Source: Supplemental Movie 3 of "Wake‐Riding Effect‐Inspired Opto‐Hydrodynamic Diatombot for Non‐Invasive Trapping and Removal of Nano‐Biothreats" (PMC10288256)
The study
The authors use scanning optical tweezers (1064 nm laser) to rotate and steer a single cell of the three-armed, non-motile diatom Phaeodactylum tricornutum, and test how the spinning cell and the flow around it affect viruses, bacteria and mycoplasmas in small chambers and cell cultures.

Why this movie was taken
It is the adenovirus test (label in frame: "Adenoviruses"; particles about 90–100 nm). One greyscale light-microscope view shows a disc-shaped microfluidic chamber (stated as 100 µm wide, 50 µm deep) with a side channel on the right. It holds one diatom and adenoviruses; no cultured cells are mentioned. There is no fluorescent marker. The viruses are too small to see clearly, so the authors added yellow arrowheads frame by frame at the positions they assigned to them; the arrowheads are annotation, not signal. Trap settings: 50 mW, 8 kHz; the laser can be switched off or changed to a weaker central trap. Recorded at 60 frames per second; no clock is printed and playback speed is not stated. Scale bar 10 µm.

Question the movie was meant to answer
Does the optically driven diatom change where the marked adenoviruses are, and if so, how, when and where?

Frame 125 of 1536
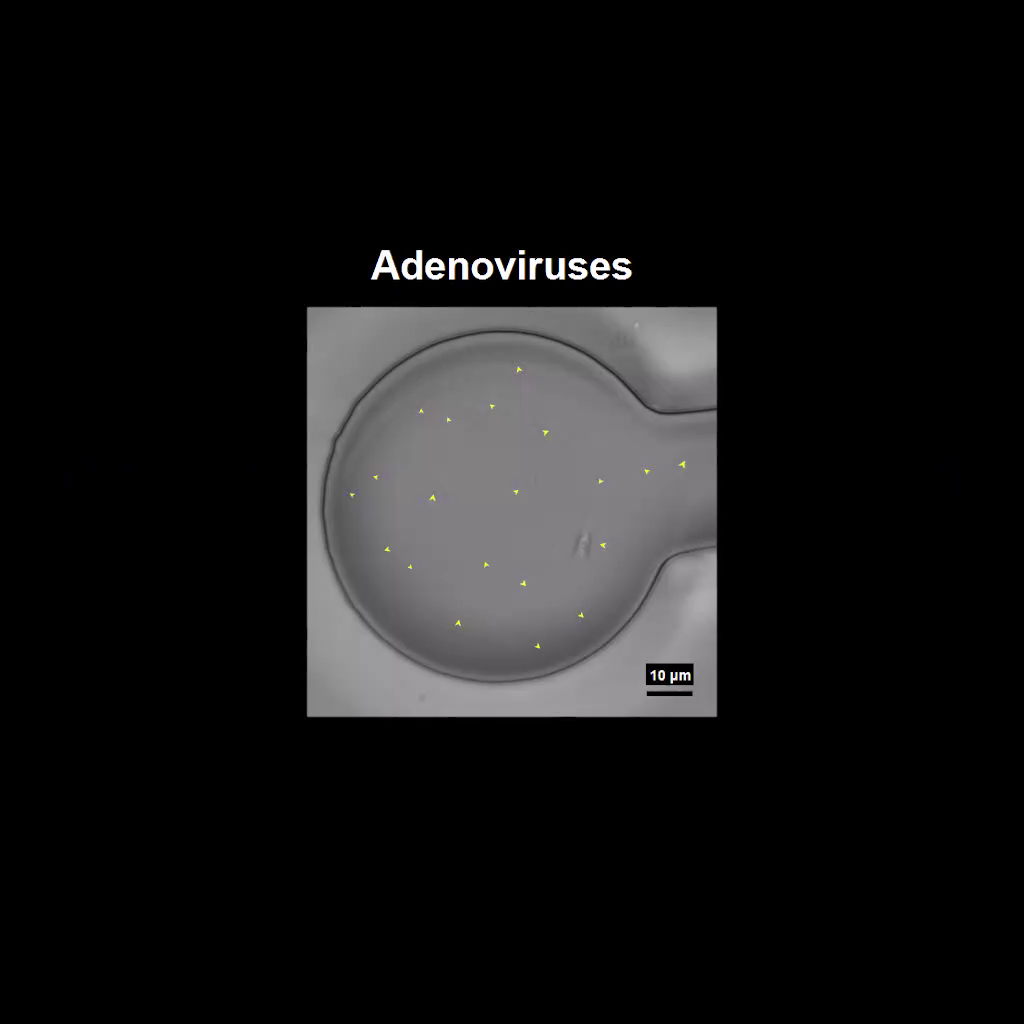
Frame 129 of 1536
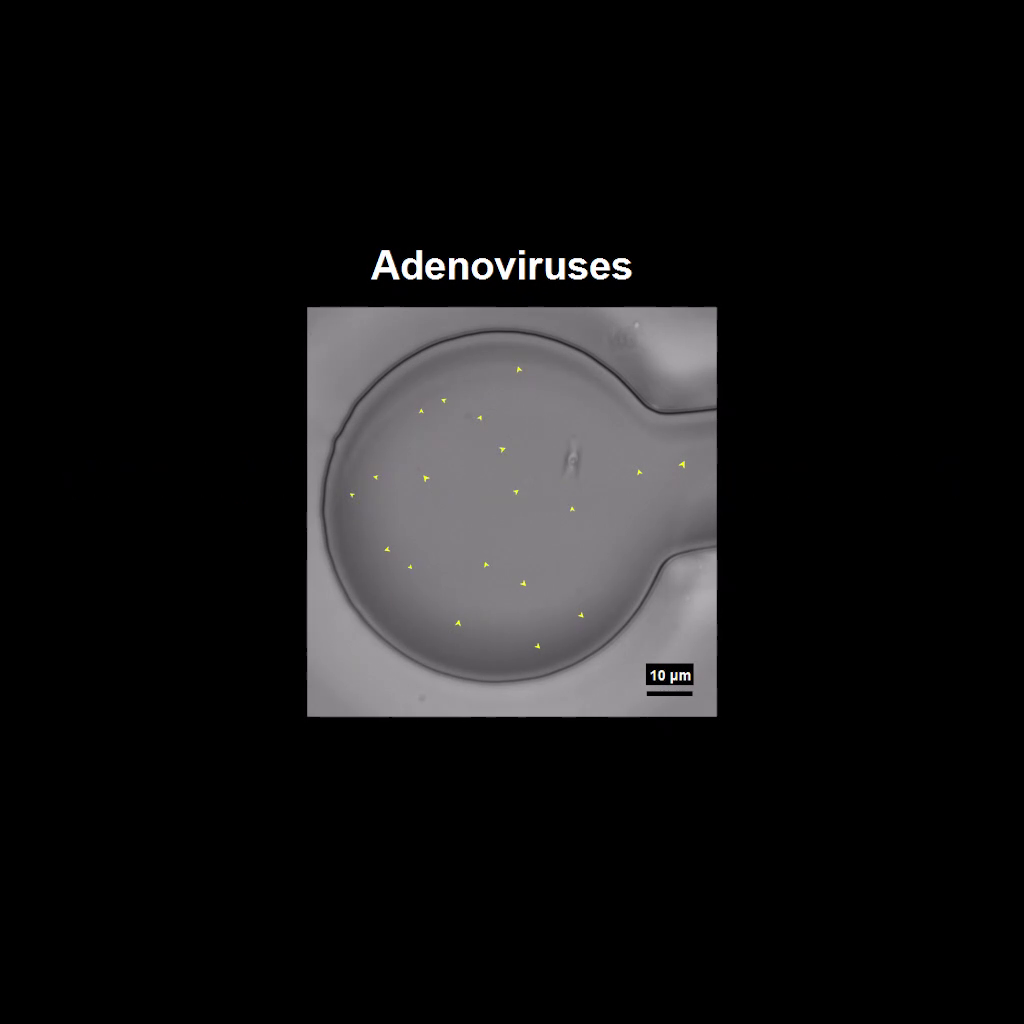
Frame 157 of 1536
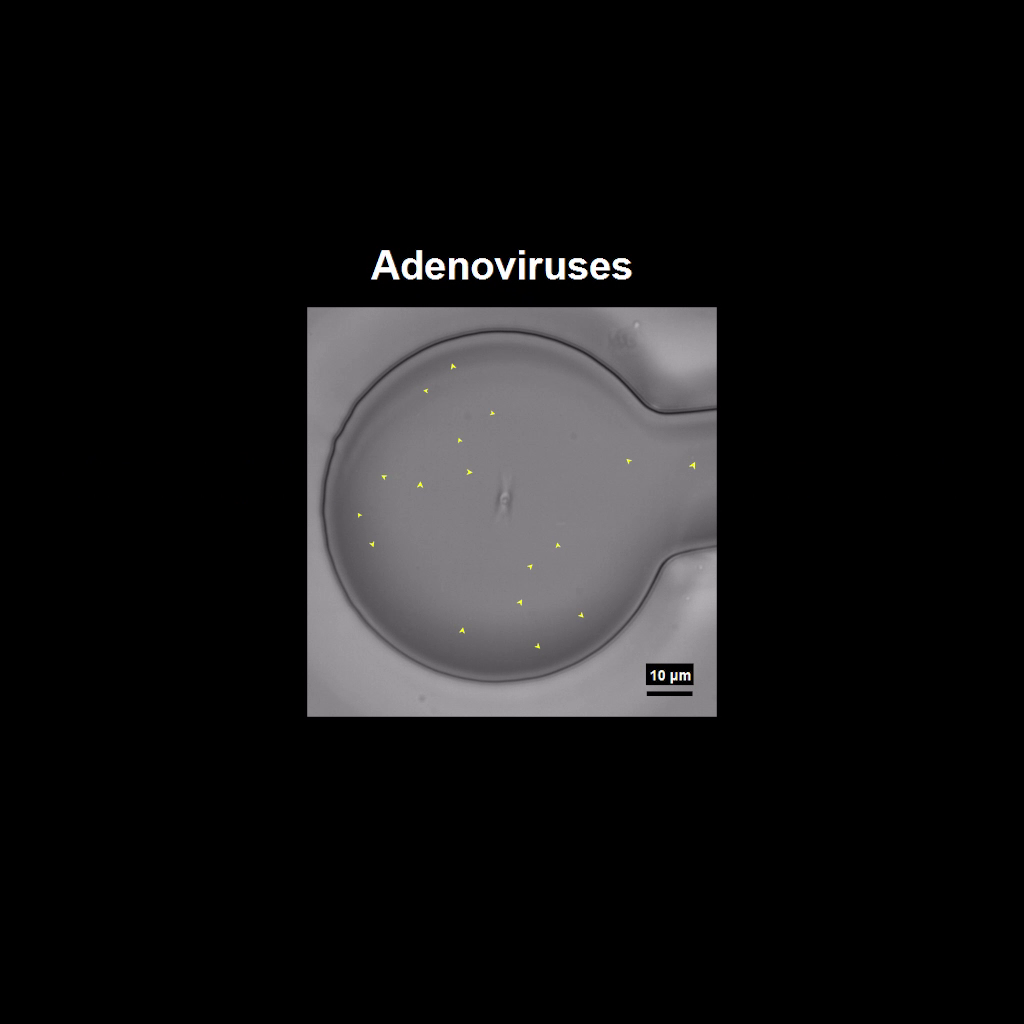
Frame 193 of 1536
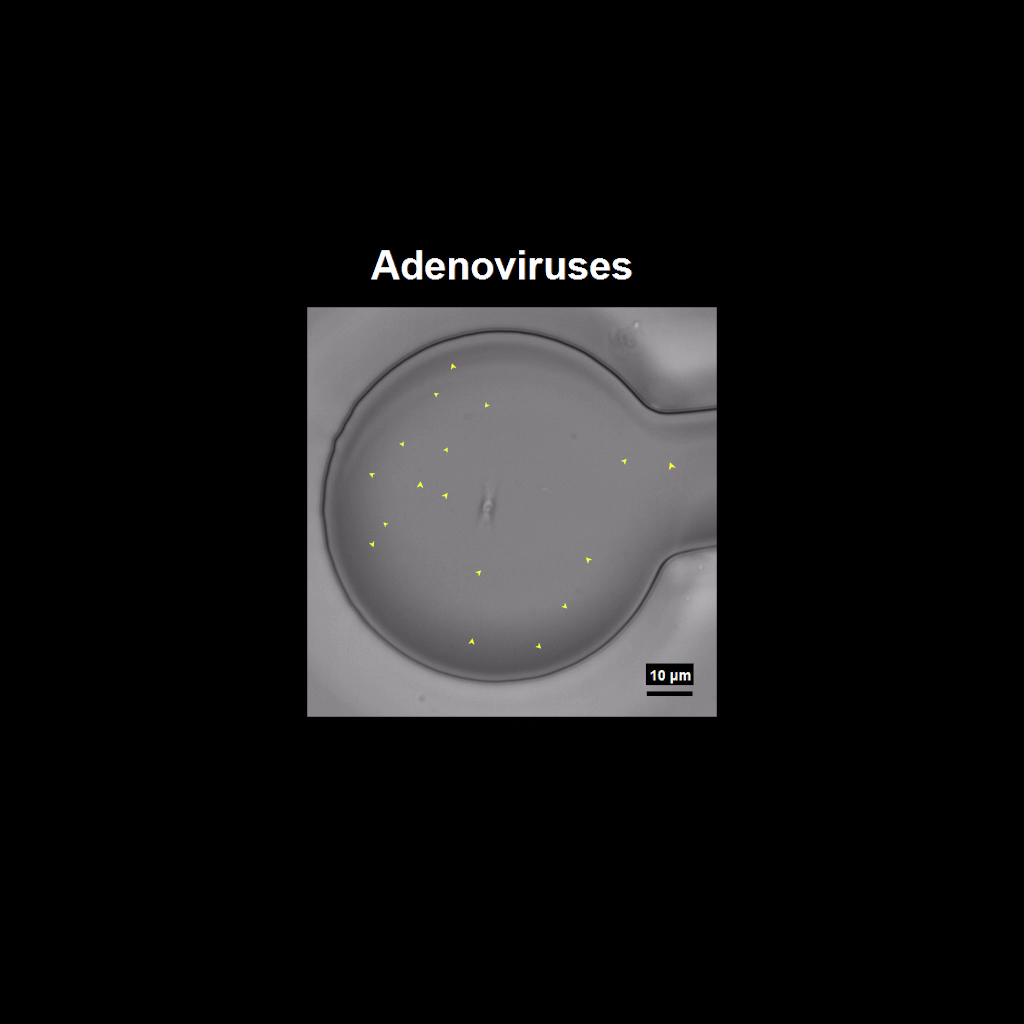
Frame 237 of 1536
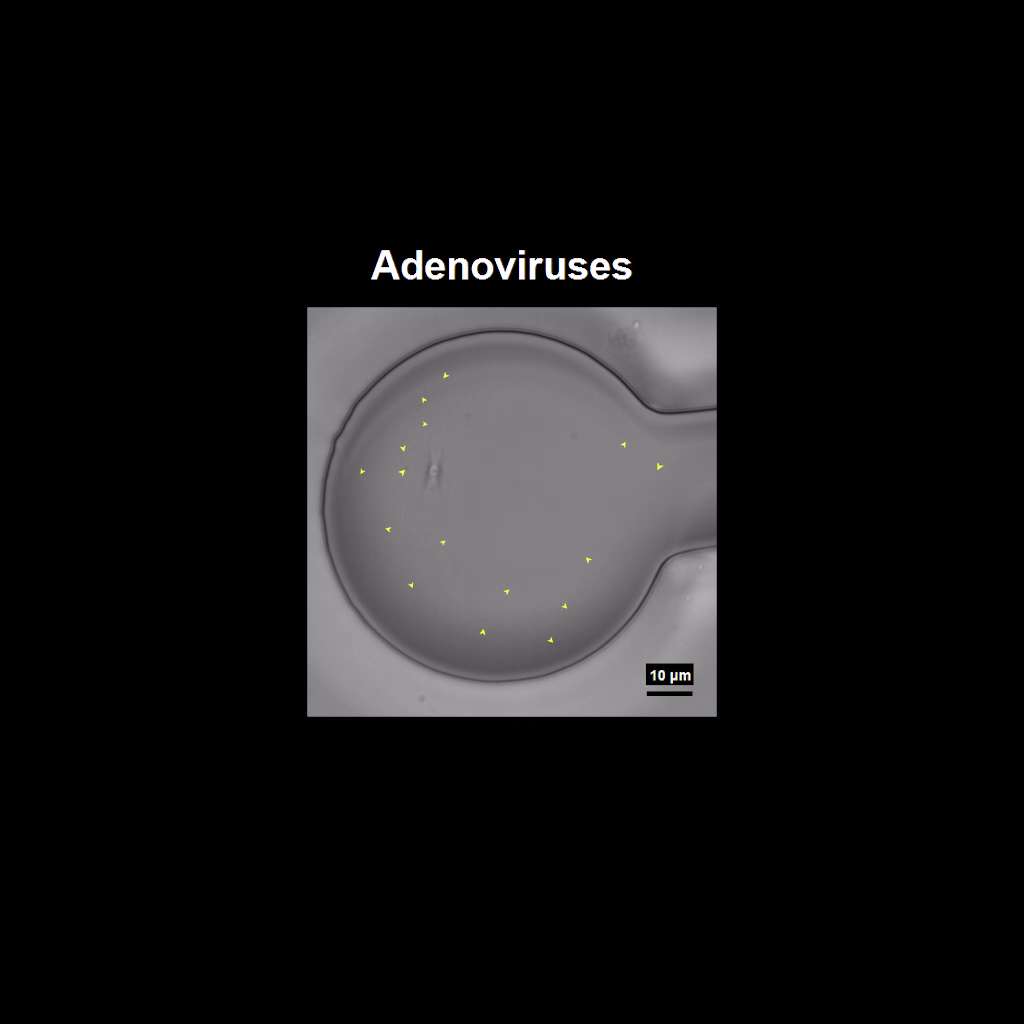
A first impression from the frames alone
Marked viruses fall from 20 to none although undriven capsids above and below the slice should keep refilling it. Seen: markers fall from 20 (125) to about 14 (253), 7 (505), 3 (661), 1 (1137) and none (1211), with only a few gains. The decline is roughly first order, with a time constant of a few hundred frames. Background: the chamber is stated as 50 µm deep. Established: capsids near 100 nm diffuse several micrometres in a second or two, so particles from neighbouring depths should enter a thin focal slice throughout a recording of this length. Inference: near-complete emptying means either that the cell clears far more than its own plane, that few capsids lie at other depths, or that the authors followed only the starting set. The last would make the clearance curve an annotation choice. The notes treat loss in two dimensions and do not raise this.

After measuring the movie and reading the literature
Virus clearance curve comes from held, hand-placed arrows
The arrows marking viruses do fall from 20 to none, but they stay frozen between jumps (one for 5.5 seconds) and few are added, so this movie cannot show whether fresh viruses drifted into view.

The question is whether a laser-spun diatom empties a chamber of adenovirus, and whether viruses at other depths should have refilled the view. The decisive tests (blinded re-annotation, depth imaging, an undriven cell) cannot be run on these files, and my search for particle signal beside the arrows was inconclusive because its E. coli positive control failed [38].

The reported decline is there. Marked particles fall from 20 at frame 124 to 14 at 253, 7 at 505, 3 at 661, 1 by 1078 and 0 at 1204 [21]. An exponential with a 335-frame time constant fits well [37]. The count rises four times, by one each [37]; up to 14 arrows could be new, since long jumps and newcomers cannot be told apart [21]. The paper already plots the decline in Fig 3e [8].

The arrows do not move as a diffusing capsid would from frame to frame. Of 2,145 linked steps, 88% are zero; the others are jumps, median 3.5 um [21]. One of 34 tracks is held for 330 frames. With jumps included the rms step is 1.7 um, more than the 1.0 um calculated for diffusion [21,37], so the arrows are updated coarsely and are not too slow on average. After release, 21 arrows stay pixel-fixed for 5 s [31]. In four of four counted panels across four movies, start and rosette numbers agree within two (20/21, 16/15, 20/19, 19/17) with two to four net gains [37]. In the E. coli movie real rods lie beside some arrows, which follow them in steps [28,31]. Arrows can therefore be coarse labels of real objects; this is about annotation style, and I infer nothing about intent.

The refill argument needs a reservoir. If 20 capsids filled a 2-10 um slice of a uniform 50 um chamber, about 214-43 newcomers would enter a perfectly swept slice in 18 s [37]. The stated concentration, however, gives only 0.8-2.4 capsids in the entire chamber [6,37]. Then no reservoir exists, but 20 marked capsids should not either. The concentration, or the identity of the marked objects, is therefore uncertain. The chamber also measures about 77 um by the scale bar, not 100 um [16].

Of the first reader's three options, following mainly a starting set is best supported (about 70%). Seen: held arrows, few net gains, matching totals. Untested: that real newcomers were present and left unmarked. Methods state that arrows were assigned at each frame [6], and signal near recently moved arrows [38] could be real particles; both count against my reading. Deep clearance by the cell is unlikely (about 6-8%) but not excluded. For this movie, the curve should not be read as three-dimensional clearance kinetics.

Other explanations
1. The cell clears far more than its own plane and beats diffusive inflow (about 8%). For: nothing in the movie excludes it; the flow has depth. Against: an idealised, perfectly absorbing slice holding 20 of a uniform suspension would receive 43-214 newcomers in 18 s (slices 10-2 um thick) [37], an upper estimate; the rosette shows 21; the reported saturation is about 39 adenoviruses per cell [5].
2. Few capsids at other depths (about 12%). For: the stated 2-6 x 10^3 per uL [6] gives only 0.8-2.4 capsids in the whole chamber (0.5-1.4 at the measured width) [37]. Against: that cannot give 20 marked ones either, so the concentration, or the identity of the marked objects as single capsids, is in doubt.
3. The marked objects are adhering or clumped and really do sit still (about 10%). For: long holds; the S10 note says some 100 nm beads adhere to glass [10]. Against: the same note says adhered beads are not collected, while 20 of 20 starting arrows vanish; arrows also jump several um [21].

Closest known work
PMC10288256 (opened, the source paper) is the nearest and the only paper opened: same decline, plotted as removal rate. What it leaves unsaid, in the parts read, is the holding of arrows, the near match of start and rosette numbers, refill from depth, and the conflict between its concentration and 20 marked viruses. These are points about method, not new biology. Not opened, abstracts only: PMC10623636 [22], 3D tracking of 200 nm beads into an optical trap, which says 2D imaging loses axial motion (same caution, different system); PMC12632838 [24], mobile particles up to viral capsids often exceed 1 um2/s (supports expected mobility). Five searches [22,23,24,33,34] found no independent test of the diatom clearance; a sixth [35] was on virus sizing.

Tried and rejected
(a) Search for particle signal near arrows after local median subtraction: 40-44% of arrow neighbourhoods exceeded the control 95th percentile; injected spots of 6 grey levels were found 98% of the time, of 3 grey levels 44% [27]. Split by state, 38% of 469 moved-arrow neighbourhoods exceed it and 0% of 72 held ones [38]. Compression around redrawn arrows could do this, and so could a real particle. The E. coli positive control, where rods are visible, gave 8.6% of 70 moved and 0% of 79 held [38], so the control fails and the test is inconclusive both ways. (b) Ring profiles round held arrows show no excess (n=42) [31]. (c) Automatic diatom tracking locked onto arrows early on; dropped [25]. (d) Blob counting merged touching rosette arrows (16); peak finding gave 21 [21,31]. (e) The first raw count included title letters and about 4 scale-bar blobs; removed [1,7]. (f) E. coli start was 15 by blobs and 16 by peaks, rosette 14 and 15 [31,37].

